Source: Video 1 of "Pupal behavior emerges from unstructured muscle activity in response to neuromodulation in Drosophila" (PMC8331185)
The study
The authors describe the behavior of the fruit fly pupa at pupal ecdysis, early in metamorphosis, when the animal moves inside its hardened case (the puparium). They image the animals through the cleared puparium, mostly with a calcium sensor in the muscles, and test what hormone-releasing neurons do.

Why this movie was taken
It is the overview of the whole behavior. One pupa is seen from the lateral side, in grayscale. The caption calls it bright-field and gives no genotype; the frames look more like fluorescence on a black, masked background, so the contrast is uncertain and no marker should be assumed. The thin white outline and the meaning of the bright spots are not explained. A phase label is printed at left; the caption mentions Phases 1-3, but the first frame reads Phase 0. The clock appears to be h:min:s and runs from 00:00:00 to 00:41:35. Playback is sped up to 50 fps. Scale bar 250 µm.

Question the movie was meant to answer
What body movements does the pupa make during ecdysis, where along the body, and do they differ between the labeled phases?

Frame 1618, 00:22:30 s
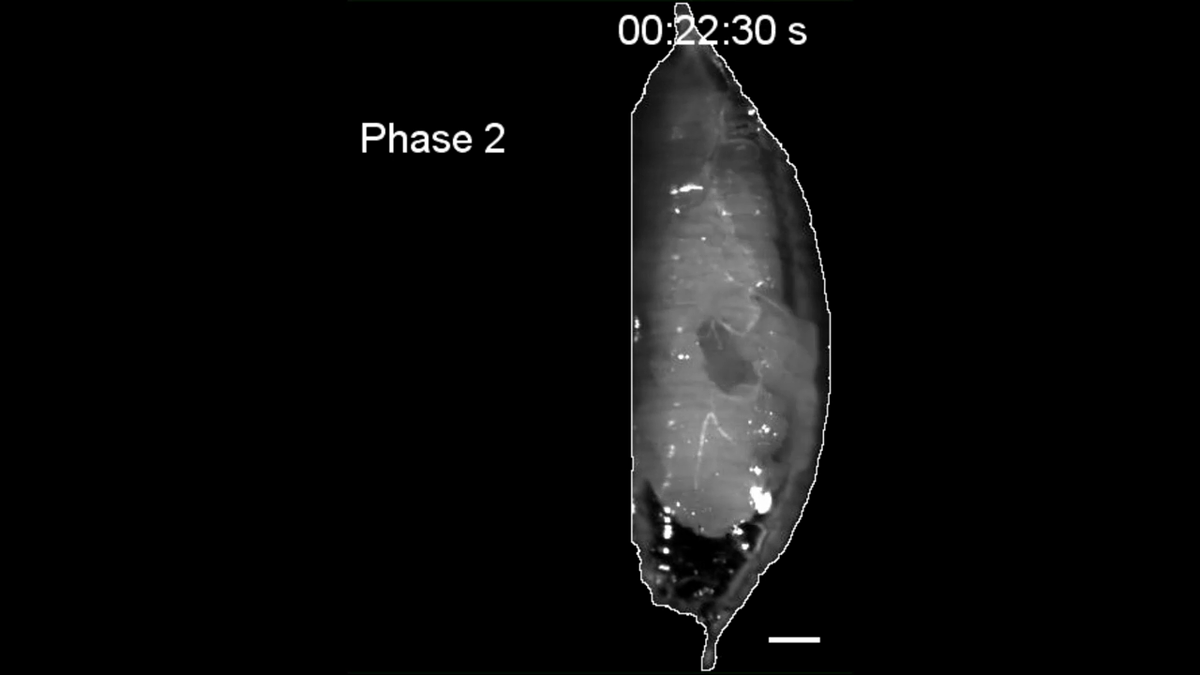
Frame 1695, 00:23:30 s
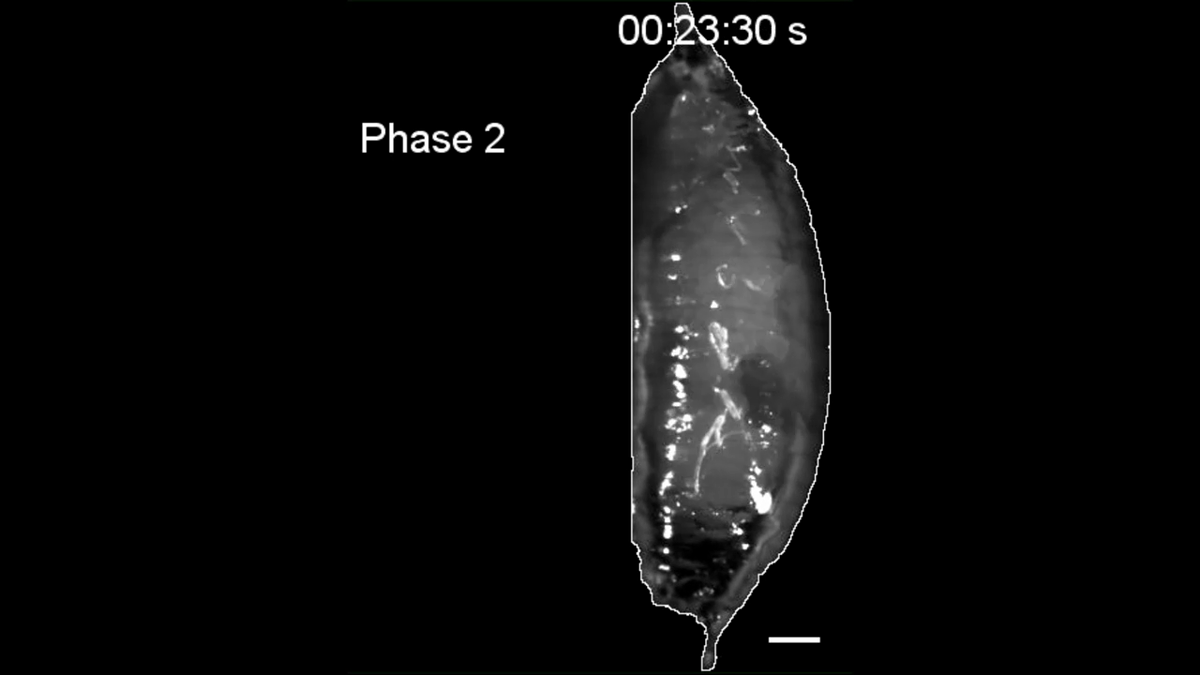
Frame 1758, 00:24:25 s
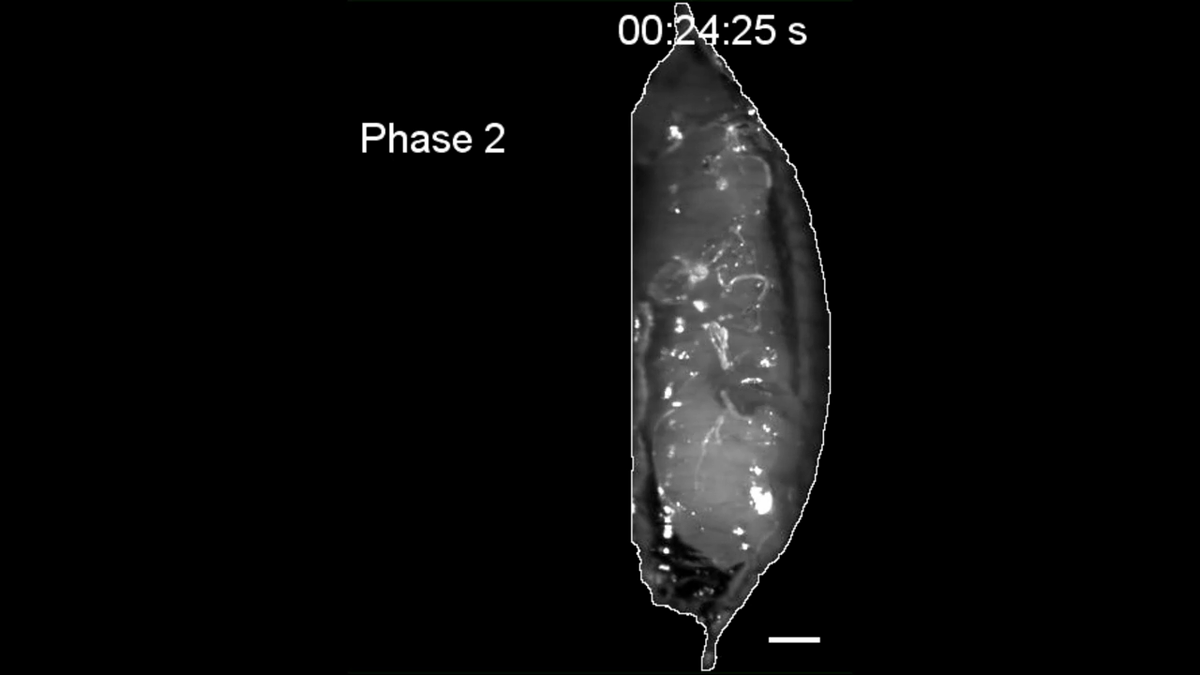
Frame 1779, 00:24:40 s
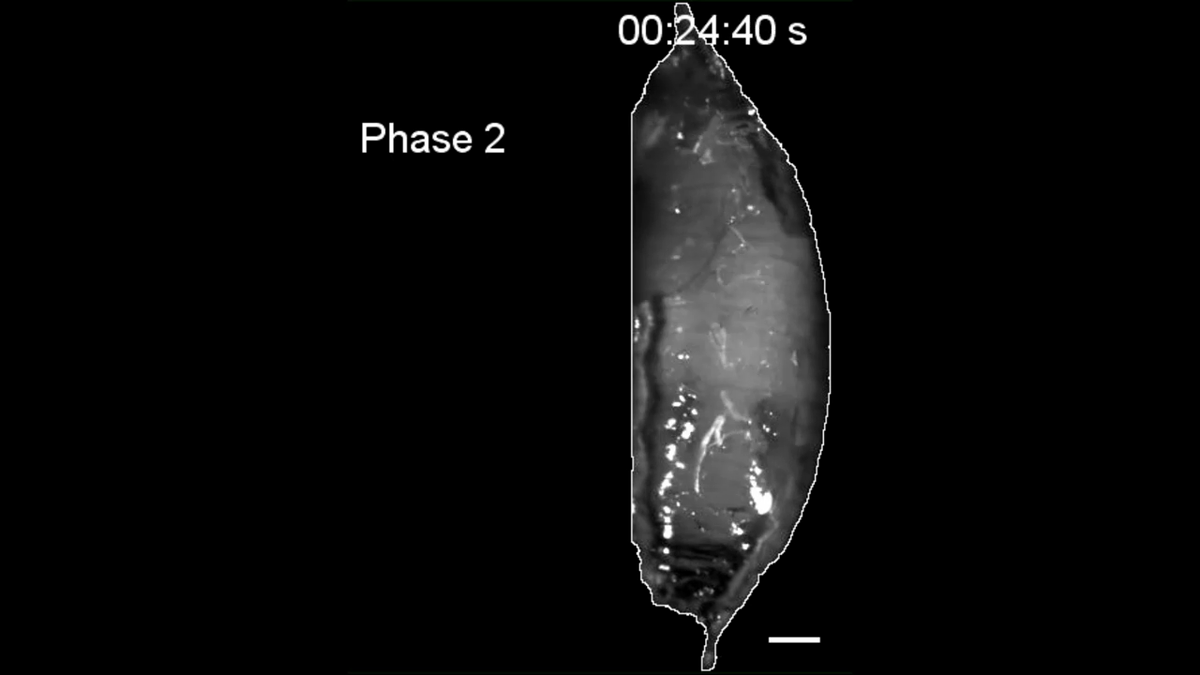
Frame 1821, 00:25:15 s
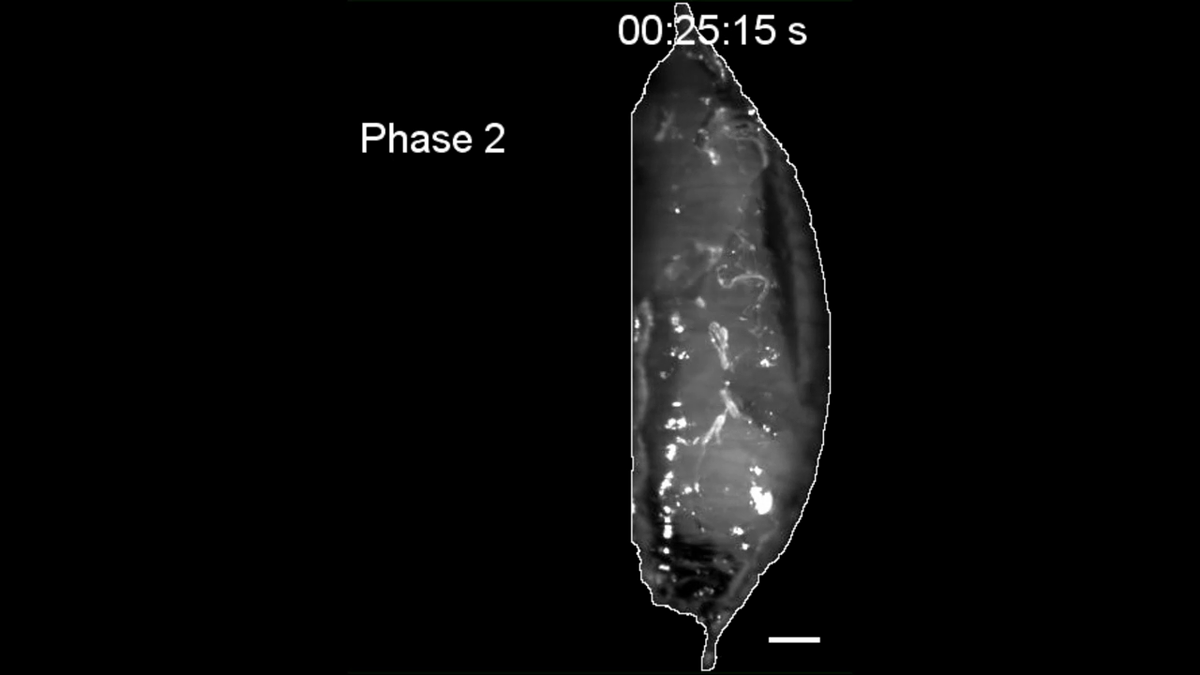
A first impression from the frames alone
Threads appear from tail to head within about two minutes, then stay locked for the rest of the movie. At 21:25 only a short bright piece is visible near the tail. An inverted V is visible at 22:30 and is much brighter by 22:35. By 23:30 a forked rear thread and a looped, knotted mid-body thread are in place, and a curved anterior thread is distinct by 23:45 to 24:25. The rear and mid-body threads then keep almost the same shape and position to 41:35 while the body pumps beneath them. Inference: the first Phase 2 squeezes pull the larval tracheal linings out segment by segment and leave them stuck to the old cuticle. Tracheal linings are known to be shed at ecdysis; the possible novelty is that this shedding is so brief, runs in the same tail-to-head order as the squeezes, and ends while pumping continues for 17 min.

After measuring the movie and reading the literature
Fly pupa sheds its larval airway linings
In one filmed fly pupa, pieces of what is very probably the old airway lining were stuck to the pupal case within about a minute and a half of the start of the swinging phase, roughly from tail to head, and stayed put for the rest of the film; the authors already report and illustrate this shedding.

When a fly pupa casts its larval skin it must also cast the cuticle lining its air tubes. The threads that appear here at 22-24 min are very probably those linings. This movie alone cannot prove it: it has no tracheal marker, no dissected case and no perturbation. Their appearance and fixed position are seen; their identity, the wall that holds them and the swings that place them are inferred.

In one pupa, all four thread regions change from a poor match to their final shape (correlation 0.07-0.22) to a good one (0.70-0.87). They cross threshold at 22:45 (rear), 23:00 (mid-body knot), 23:25 (fork) and 23:40 (anterior curve). Using single-frame templates, three of three tested threads then stay within a pixel in 98-100% of 187 frames. Three of three threads seen in Phase 1 do not: they are within a pixel in only 10-62% of 60 frames. The anterior curve is the weakest, with zero shift in 63% of frames, and a faint strand beside it fades. My earlier comparison regions were static and proved nothing about motion.

Deposition then stops in the area seen: 1,093 newly persistent bright pixels by 25:30, and no more than four in any later window.

Several details of the first reading fail. The piece at 21:25 moves away and comes back. Phase 2 begins on the label at about 22:10, not 22:30. The first V is remodelled. The order is only loosely tail to head, because the fork settles after the knot in front of it, and a pixelwise onset map gives only a weak trend. Moving threads are visible in Phase 1, as expected if Lifts draw the trunks out first. Brightening at 22:35 may be muscle light, since the paper says tracheae in its panel are seen by scattered light.

The authors already say it: Swings extrude the linings, 'deposited in ascending segments on the puparium with each Swing', and Figure 8F shows the pieces in another animal. Table 1 lists shed trachea as a function. Four other movies cannot test it. Figures 1, 4, 7, 8 and a supplement of 8 were opened; only Figure 8 shows threads.

What remains is a timing detail: about 90 s after the Phase 2 label, against a mean P2 of 5.7 min. Head structures rearrange in the same window, and published head eversion comes 1-2 min after swinging starts, so early completion is unsurprising. Whether each Swing lays one piece, and whether other pupae share the timing, is untested.

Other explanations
(1) Threads already in place but hidden. For: other fixed spots exist from the start. Against: templates near baseline for 20 min in 4 of 4 regions; the V changes shape before settling. 3%.
(2) Living tracheae or muscles. For: muscles flash in the same window. Against: 3 of 3 late threads stay within 1 px in 98-100% of frames while 3 of 3 Phase 1 threads move. 1%.
(3) Display or lighting artefact. For: brightness follows muscle flashes, so the jump at 22:30-22:35 may be lighting rather than deposition. Against: position and shape persist when dim, and the normalised correlation does not depend on overall brightness. Under 1% for the threads themselves.

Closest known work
Nearest: PMC8331185 (the source; opened by keyword passages): same objects, same phase, same ascending order, same proposed Swing mechanism. Left over: per-thread times in one pupa, and no further thread after about 25:30. PMC4581697 (opened): head eversion follows within about 1-2 min of swinging, which continues for about 10 min; the passages seen do not mention lining deposition. PMC10549192 (opened): loss of larval dorsal trunk cells up to 30 h after puparium formation; cells, not cast linings. PMC9856751 (opened): pupal ecdysis movements tear dendrites; analogue only. PMC5720592 (opened; no match for trachea or lining). PMC12393706 (opened; tracheal passages seen concern larval ecdysis and ETH release). Robertson 1936, cited by the source, not opened.

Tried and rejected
First template regions were misplaced on permanent bright spots; discarded and redrawn. Pixelwise onset map too noisy. Control regions in a check proved static, so that test was repeated with moving Phase 1 threads and single-frame templates. Other movies lack background signal. Timing against head eversion: head structures are clearly rearranging at 22:55-23:45, which overlaps deposition, but the moment of eversion was not measured, so no claim is made. Individual Swings were not separated at 5-s sampling, so 'one piece per Swing' is untested. Five searches on lining shedding gave no closer openly readable paper; a sixth located the companion network paper.

